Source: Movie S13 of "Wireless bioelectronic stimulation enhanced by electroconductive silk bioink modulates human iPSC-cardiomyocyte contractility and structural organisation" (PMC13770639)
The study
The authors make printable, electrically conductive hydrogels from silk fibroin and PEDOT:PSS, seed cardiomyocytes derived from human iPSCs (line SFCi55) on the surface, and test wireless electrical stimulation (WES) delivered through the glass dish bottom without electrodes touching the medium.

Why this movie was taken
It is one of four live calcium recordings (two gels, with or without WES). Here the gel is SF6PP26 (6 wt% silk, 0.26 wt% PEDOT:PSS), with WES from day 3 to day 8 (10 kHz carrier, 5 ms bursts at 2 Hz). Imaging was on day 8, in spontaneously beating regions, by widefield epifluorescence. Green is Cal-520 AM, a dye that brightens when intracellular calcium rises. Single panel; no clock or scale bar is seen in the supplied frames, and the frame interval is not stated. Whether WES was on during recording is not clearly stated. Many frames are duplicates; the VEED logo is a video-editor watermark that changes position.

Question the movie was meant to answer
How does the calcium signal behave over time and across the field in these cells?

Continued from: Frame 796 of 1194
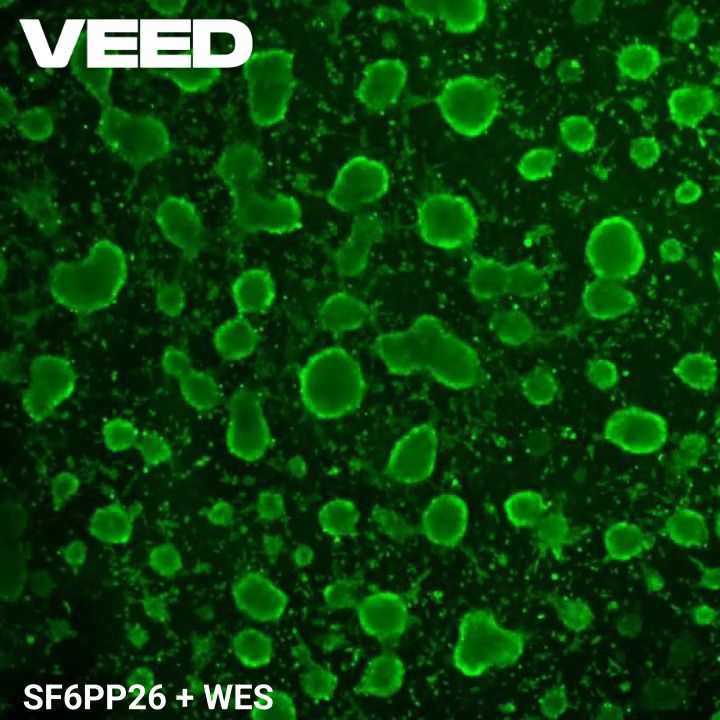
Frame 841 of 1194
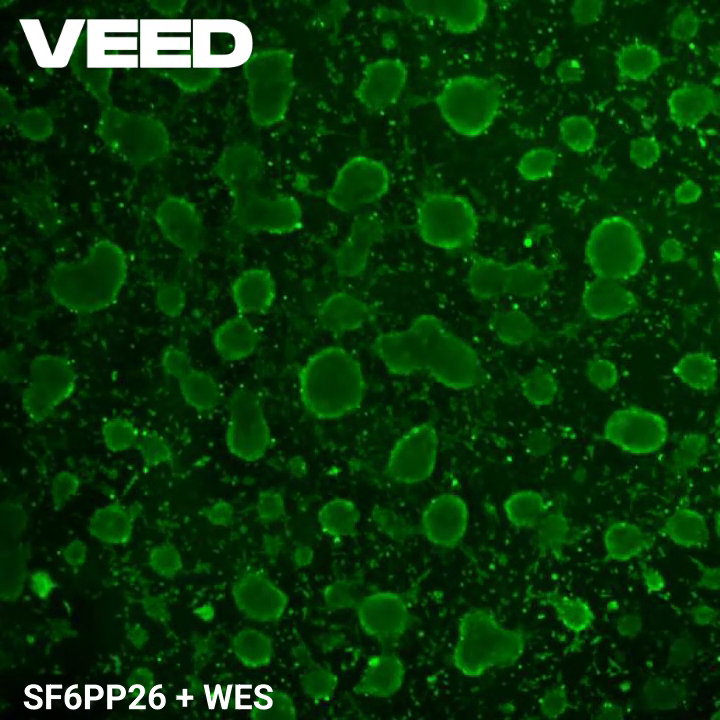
The majority network and the lower-right oval group are both recovering from the fifth transient. Their calcium falls steadily with no new shared rise, and in the touching pair the spiky member again drops almost to background while its rounded partner keeps its rim.

Against this recovery, the process-bearing cluster near the three-lobed island fires again, filling body and processes together. Its rise takes about 12 frames and it falls to half in about 26, close to the network islands. This is its sixth event, at intervals that vary from about 120 to 208 frames. A small, poorly coupled myocyte cluster pacing itself irregularly fits best, since automaticity in such cells joins membrane pacing to local store release [PMC13466060]; oscillating non-myocytes are not excluded. The small lower-right edge cluster begins almost with it but climbs more slowly, over about 17 frames, whereas earlier it was fading as its neighbour flared. This variable lag makes a fixed relay between them less likely.

Small lower-left clusters then flash one after another, and a spot on one bottom island brightens while the rest stays dim. That spot could be an overlying cell or local release that fails to spread.

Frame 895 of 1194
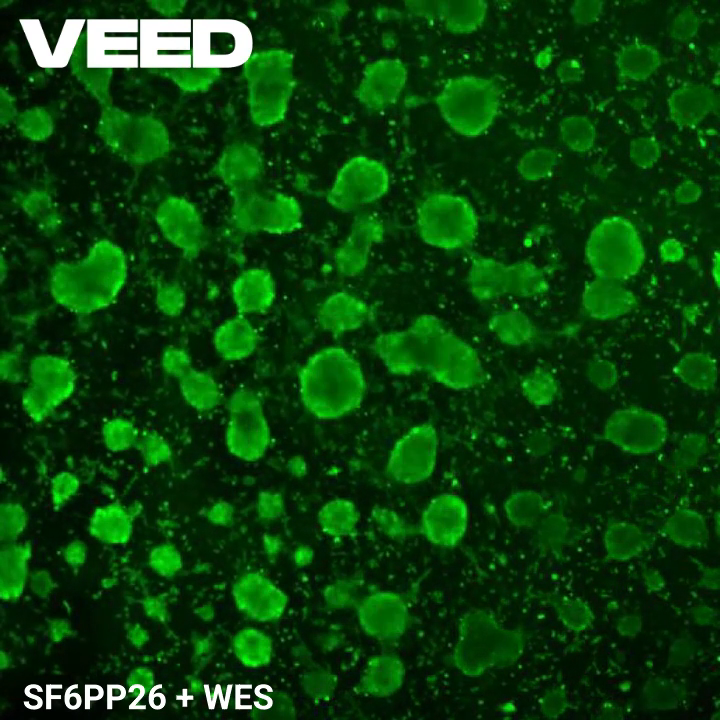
The majority network fires a sixth shared calcium transient, this time starting at the lower left, as the second did. The lower-left edge pair and a few neighbouring islands begin rising first, with the far-left island above them. One sample later calcium has jumped across the left, centre and upper field and in the right-hand pair, while the three-lobed and upper-right islands stay dim. Upper, central and lower-left starts have now all been seen, the lower left twice, which strengthens the case for competing or shifting pacemakers. The edge pair has been early only when it leads, so it now looks like a recurrent source with variable coupling to the network.

The oval group and touching pair remain dim, breaking their pattern of rising before or with the majority. They therefore cannot be an obligatory trigger, and two drifting rhythms or an intermittent link become likelier.

Beforehand, network calcium slowly falls while lower-left clusters, the small body beside the compact upper-right cluster and the cluster beside the right-hand pair flash. The last again precedes the network, but excitation starts on the far side, arguing against it as this event's trigger.

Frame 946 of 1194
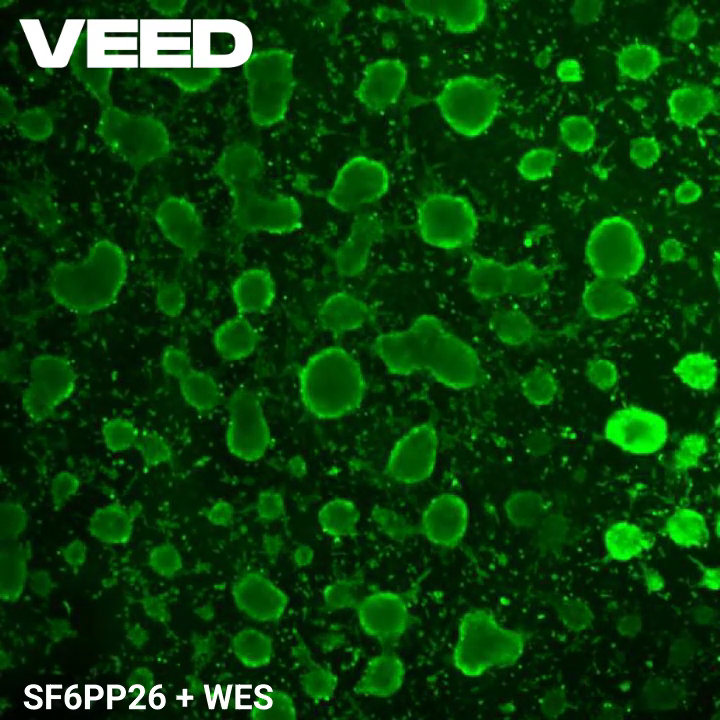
The lower-right group now fires after the majority network, completing a shift from leading it, to rising with it, to following it. This favours two pacemaking networks with drifting rhythms, although a weak, variable link is not excluded. The majority's sixth transient first reaches the right-hand pair, then the three-lobed and upper-right islands, and is well into recovery before the lower-right islands rise.

Within that group, the two islands below the oval and a small body beside it brighten first. The oval is still only slightly raised and jumps one sample later with the island above it at the right edge. Excitation therefore probably starts in the lower members this time. Fine processes between the islands also light up. The oval fills as a bright ring around a dim centre, perhaps from poorer dye loading or weaker deep-cell responses.

A small island just above the oval fires with the majority instead, so coupling, not distance alone, seems to set the boundary. The touching pair has not yet joined, matching its earlier late firing.

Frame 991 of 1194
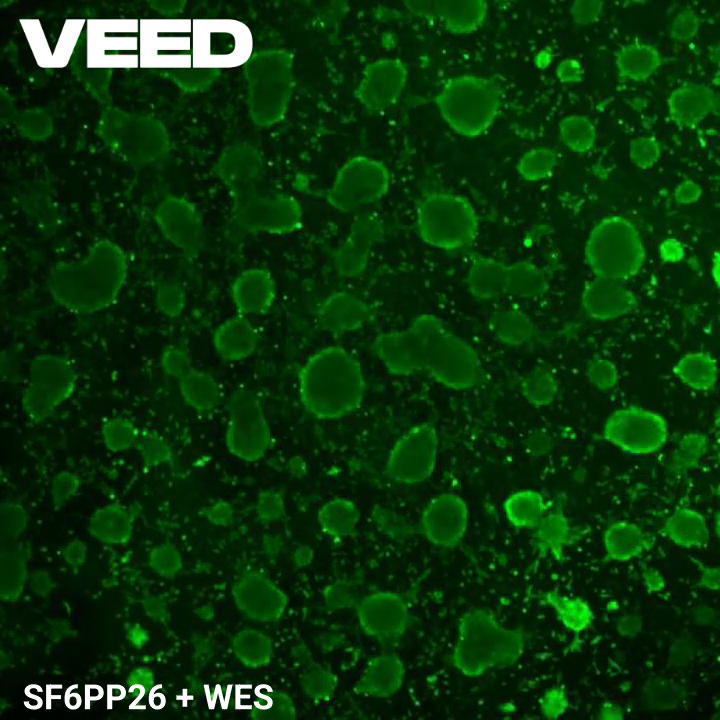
The touching pair now fires late in the lower-right group's event, about 27 frames after the oval jumps and well after the majority transient. Now that the two networks have drifted apart in time, this timing ties the pair to the oval group rather than the majority and strengthens the case for late excitation through a weak link. The rounded member and its spiky partner rise together, the partner's processes filling with it, so the weak link lies outside the pair.

The oval group meanwhile clears calcium, quickly and then slowly, leaving bright rims. The majority islands fade only slightly, still between beats.

The process-bearing cluster near the three-lobed island then fires, rising over about 12 frames, nearly as fast as the network islands, and is brightest at the end. This again looks like a self-paced local transient. The cluster beside the right-hand pair flashes too, followed by small clusters at the bottom edge and lower left. The large islands do not respond, so these events remain local so far.

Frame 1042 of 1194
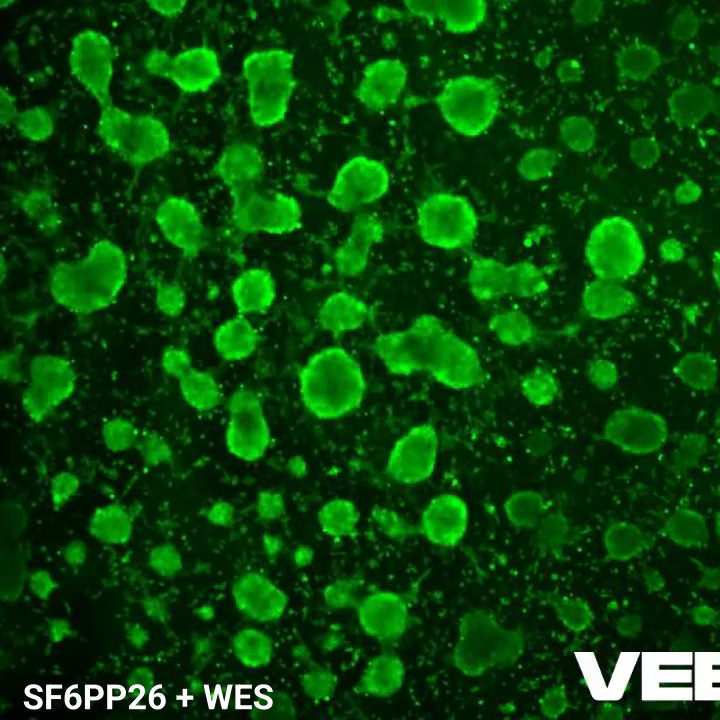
The majority network fires its seventh shared calcium transient, and the start has returned to the upper field. A top-edge island rises first and stays bright. About two samples later, calcium begins climbing in the upper-left islands and those just left of centre. One sample after that, it has jumped through most of the network, including the far-left kidney-shaped island and the right-hand pair. The large island just below the top-edge leader joins only with the general jump, so excitation either follows connections rather than distance or began independently upper left. A narrow neck between two upper-left islands also carries signal, a plausible conducting route.

The lower-left edge pair stays dim, supporting its role as only an occasional source. The last three majority intervals are similar despite different starting regions, so competing pacemakers may share a comparable rate; regularity alone does not show pacing by WES.

The three-lobed and upper-right islands still lag. The oval group, touching pair and process-bearing cluster have dimmed as calcium is presumably cleared, and the oval group again does not lead.

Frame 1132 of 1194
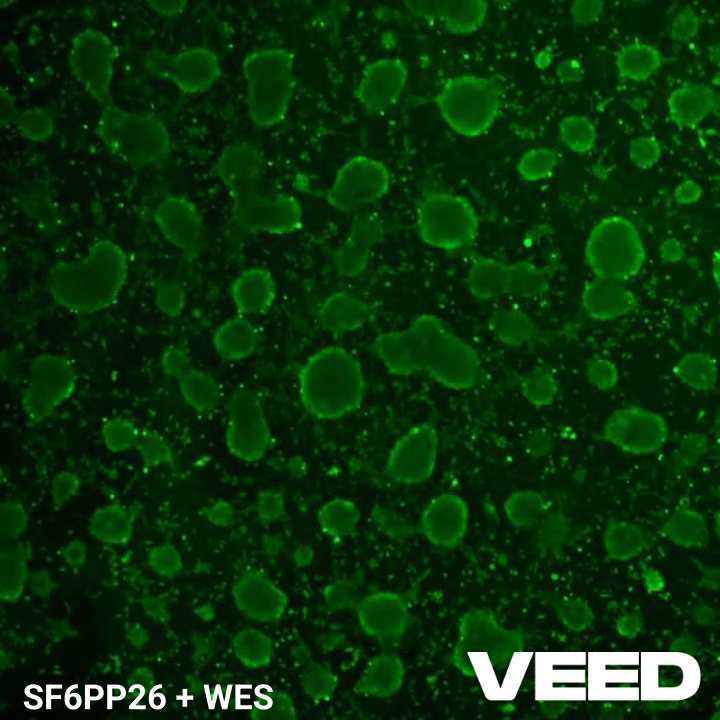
The majority network completes its seventh shared calcium transient, and excitation again reaches its edge last. The three-lobed bottom island, a small neighbour beside it and the upper-right islands brighten one sample after the general jump. The small island above the oval does too, so it again follows the majority while the oval group stays quiet.

The lower-left edge pair lights up about a sample later still and remains above its starting level at the end. My last note took its dimness too readily as non-participation: having led, followed and apparently skipped different events, it probably has its own pacing, a variable link to the network, or both.

Calcium then falls steeply and levels off, leaving rims brighter than centres, as SERCA and sodium-calcium exchange presumably clear it. The process-bearing cluster also fades.

During recovery, the small lower-right edge cluster flashes, followed by the small body beside the distant compact upper-right cluster. The large islands do not respond, so these events remain local.

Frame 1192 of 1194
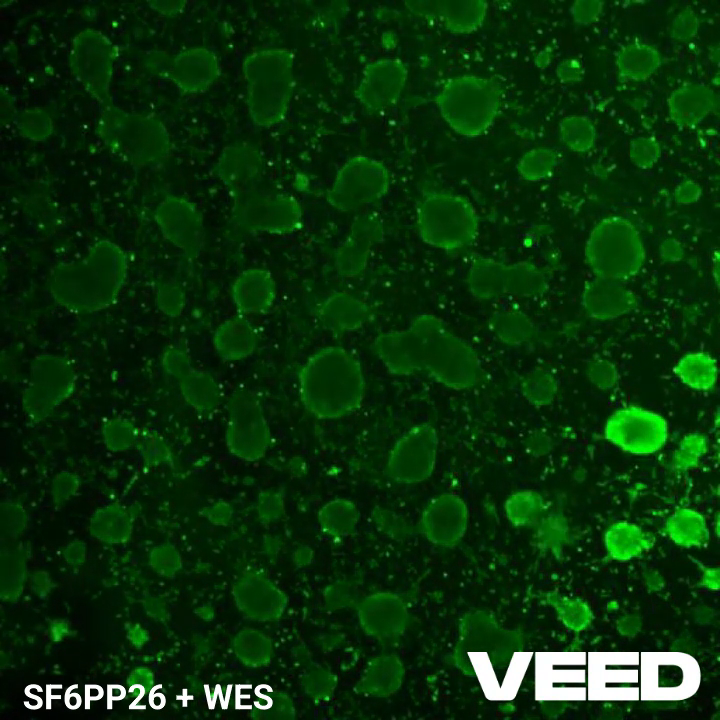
The lower-right group fires alone while the majority network rests. Its lag behind the last majority transient is clearly longer than the time before, so the drift between the two continues. That favours two separately paced networks over a fixed weak link, and again shows that neither captures the other.

The oval, its right-edge neighbours and the two islands below rise in the same sample, peak in the next and are starting to fade, so no leader is resolved. Fine processes between them brighten too. The touching pair again joins about two samples late, its rounded member brighter, supporting delayed excitation through a weak connection.

The process-bearing cluster near the three-lobed island rises one sample before the group. It could have triggered the group, but it fired after it last time, so coincidence is at least as likely. Small lower-left clusters also flash without recruiting neighbours.

Overall, calcium activity is synchronised within networks but not across the field, giving no sign of uniform capture by WES.

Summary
The human iPSC-derived cardiomyocytes form islands that act as coupled networks. Calcium jumps as channels and stores open, then falls as SERCA and sodium-calcium exchange presumably clear it. No clock is shown, so times are frame numbers.

The majority network fires seven shared transients. The large right-hand pair reaches half-rise near frames 83, 220, 417, 599, 753, 897 and 1039, so intervals range from about 137 to 197 frames. Each rise takes about 10 frames and the fall to half 22 to 30. Resting signal returns to nearly the same level each time, so bleaching is small. Excitation seems to start in different regions: upper or upper left (77, 412, 597, 1033), lower left (211, 884) and centre (749). The three-lobed bottom island and upper-right islands follow about 10 to 15 frames late.

The lower-right oval group is already fading at frame 1. It then fires near 159, 342, 568, 751, 932 and 1172: ahead of the majority at first, with it near 751, after it near 932, and alone at 1172. The touching pair leads this group once (150) and follows it late the other five times. Small clusters also flash locally without recruiting neighbours, each repeating at its own interval.

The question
The movie answers this largely, apart from real time and cause. It clearly shows repeated calcium transients with a fast rise and slower fall, synchronised within networks but not across the whole field. Frames 211 and 412 show the majority starting from different regions, frame 316 shows local events during its rest, and frame 1192 shows the lower-right group firing alone.

Beat rate, conduction speed and decay time cannot be given without a frame interval. This movie has no unstimulated control, and it is unclear whether WES was on. In the companion recordings, small regions rise and fall together far less: mean pairwise correlation is about 0.7 here, 0.16 for the same gel without WES, and 0.06 and 0.04 for the other gel with and without WES. Each is one field, and cell layout differs greatly, so these recordings alone do not show that WES caused the difference.

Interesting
1. The two networks drift past each other, and the majority's starting region moves. This could mean separate pacemaking networks, with several competing pacemakers in the larger one. I am confident of the drift, less so of its cause; a weak, variable link remains possible. Fast voltage imaging, gap-junction block and cutting candidate bridges would test it.

2. Large islands dim centre first. With clipped bright pixels left out, centres halve in about 20 frames and rims in about 26 to 34 (later still in the oval), so display saturation is not the whole cause. Deep cells might clear calcium faster, but dye penetration and widefield blur could produce the same pattern. Confidence in the biology is low. Confocal or light-sheet imaging with a genetically encoded sensor would help.

3. Small clusters keep their own rhythms. One near the lower-right edge fires eight times, 142 to 166 frames apart; the process-bearing one nearby fires eight times, 120 to 208 apart, with a rise and fall close to the network's. Only the edge cluster is clearly slower, rising in about 17 frames. Self-paced, poorly coupled myocytes fit best; oscillating non-myocytes remain possible. Troponin and vimentin staining after recording, plus IP3-receptor, ryanodine-receptor or L-type channel blockers, could separate them.

